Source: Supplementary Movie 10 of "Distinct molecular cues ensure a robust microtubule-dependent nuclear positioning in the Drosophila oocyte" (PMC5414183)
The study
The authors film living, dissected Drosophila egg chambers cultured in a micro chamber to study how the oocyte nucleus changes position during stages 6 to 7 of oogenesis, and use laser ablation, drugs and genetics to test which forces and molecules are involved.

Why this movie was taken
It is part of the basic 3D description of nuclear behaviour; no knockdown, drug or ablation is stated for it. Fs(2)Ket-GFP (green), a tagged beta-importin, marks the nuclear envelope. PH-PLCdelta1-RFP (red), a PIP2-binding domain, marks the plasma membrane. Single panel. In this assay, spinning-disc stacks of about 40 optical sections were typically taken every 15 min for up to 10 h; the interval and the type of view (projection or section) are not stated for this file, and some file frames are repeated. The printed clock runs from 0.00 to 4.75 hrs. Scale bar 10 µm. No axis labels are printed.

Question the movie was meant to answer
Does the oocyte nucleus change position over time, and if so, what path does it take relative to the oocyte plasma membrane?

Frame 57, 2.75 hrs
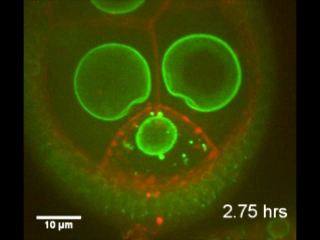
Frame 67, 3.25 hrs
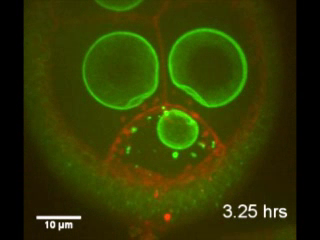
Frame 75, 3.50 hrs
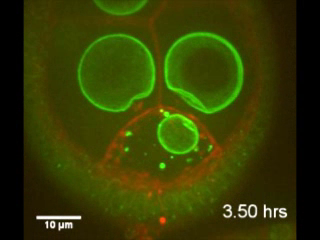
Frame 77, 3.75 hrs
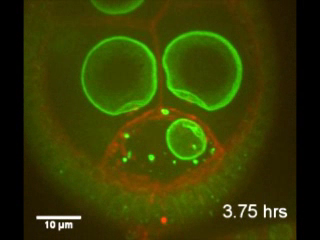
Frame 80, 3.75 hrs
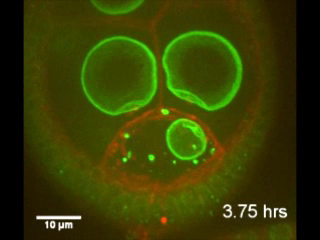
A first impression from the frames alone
The migrating nucleus folds on its leading, membrane-facing side, and the fold stays there as if the nucleus slides without rolling. Frames: the envelope is nearly round at 2.75 hrs, notched at the leading shoulder by 3.00, infolded at 3.50-3.75 and deeply notched at 4.25-4.75, always toward the anterior membrane. The trailing side shows only one brief pocket at 4.00. Established: microtubule pushing is reported for this nucleus, and a localized push from behind would be expected to dent the trailing side. Inference: from 3.25 to 4.75 hrs the nucleus advances about 4.5 µm (rough sum of the noted steps) with a radius near 4.5 µm. Pure rolling would have turned the fold by about a radian, and it did not turn that far. Either the nucleus glides with one face held toward the cortex, or the fold is continually remade there by drag or cortical force.

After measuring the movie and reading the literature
Migrating egg nucleus keeps its membrane-facing fold
In two of two fly egg-cell nuclei with a traceable dent, the dent kept facing nearly the same way while the nucleus moved about 5 µm, which a fold fixed to a rolling nucleus would not do; the paper already shows that dents do not line up with the direction of travel.

What cannot be tested here comes first: no mark in these movies is surely fixed to the lamina, so the turning of the envelope itself, and the cause of the fold, stay open.

A fold does form on the migrating oocyte nucleus, and it is more than noise. Tracing the envelope shows a dent from 3.25 h, 0.9-2.0 µm deep on a nucleus of radius about 4.2 µm, bearing 41-57° until 4.75 h. The early part is a second line inside a nearly complete outline; only from 4.25 h is the outline itself notched.

The fold is not on the leading side. The nucleus moves down and to the right at -18° to -66°, so the fold lies roughly at right angles to the motion, on the flank facing the anterior membrane. The trailing side also stays slightly flattened after 4.00 h.

From 3.50 h the nucleus advances about 5.6 µm, enough for about 76° of rolling, while the fold turns by 4-10°. From 3.25 h the less favourable of two methods gives +20° against about 84°. In Movie 1 the posterior dent stays within 12° through about 4.9 µm, where rolling would give about 56°. So in 2 of 2 measurable nuclei, a fold fixed to an in-plane rolling envelope is ruled out. Movie 12 shows a similar late anterior fold, but its fitted bearings are too erratic to count.

A dent pressed from outside would stay put whatever the envelope does. One inner dot in Movie 10 seems to turn clockwise; if it is inside the nucleus, that argues against pure gliding.

Migration is not needed for folding. Two of two measured nurse nuclei fold over the same hours, one by 3.1 µm. Nurse nuclei wrinkle in 4 of 4 other two-colour movies opened, and in Movie 6 the oocyte nucleus is dented without migrating. General softening or culture effects probably contribute.

The source paper already makes the central point: 429 time points in 50 migrations show no relation between dents and direction, Fig. 1d shows an antero-leading dent, and Fig. 1b a notched docked nucleus. It calls the movement sliding, means unknown. The constancy of dent bearing was not found there or in the review passages read. It is a modest addition from two nuclei.

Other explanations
1. General wrinkling with stage or culture (contributes, about 50%; not exclusive). Two of two measured nurse nuclei, which do not migrate this way, fold over the same hours: right 1.0 µm at 1.5 h, 2.7 at 3.0 h, 3.1 at 4.75 h; left up to 1.9 µm but variable; mostly toward the oocyte. Nurse nuclei also wrinkle in 4 of 4 other two-colour movies opened (by eye). In Movie 6 (ablated, no migration) the oocyte nucleus is dented throughout.
2. Drag or cortical force on a leading face: about 10%. The fold is on the flank and persists when a step is only 0.2-0.4 µm (4.25, 4.50 h).
3. Overlap of two depths in a projection: true in part for 3.25-3.75 h; unlikely for 4.25-4.75 h; Movie 1 shows single-outline dents.
4. Rolling with the fold fixed in the lamina: under 10% in-plane for the two nuclei measured. Rotation about an axis in the image plane is untested.
5. Fold continually remade while the envelope turns: about 20%, not excluded.

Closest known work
PMC5414183 (opened) is nearest: same movies; dents on sides other than the rear, misaligned with motion, and 'sliding' already stated. Left as new: only the measured constancy of dent bearing against the turn expected from rolling, in 2 nuclei.
PMC10814754 (2024 review; passages opened): repeats sliding along the membranes; describes nuclear rotation only in the germarium. No indentation or rolling passage at stages 6-7 was returned.
Zhao et al., Science 2012 (microtubule pushing, rear indentation): not opened; the identifier I tried was not in the open collection. Known as cited in the source paper and its reviews. It may contain relevant dent tracking.
PMC13650492 (abstract only): nuclear wrinkles in epithelial cells; a different system.

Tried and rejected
Threshold segmentation merged the nucleus with puncta; discarded. The first polar trace underestimated dents because of hull pixelation; replaced by the circle fit. Movie 12 fits give -107°, 45°, -85°, -74°, 47°, 49°, 47° and are unreliable, so only the visible late fold is claimed. Circle fits of nurse nuclei as drift marks were unstable; red-channel registration was used, though the oocyte also grows. The inner dot and external puncta cannot be followed surely at 15 min or placed in depth. Movies 6, 9 and 11 were judged by eye only. Searches on rolling and culture damage gave nothing relevant.

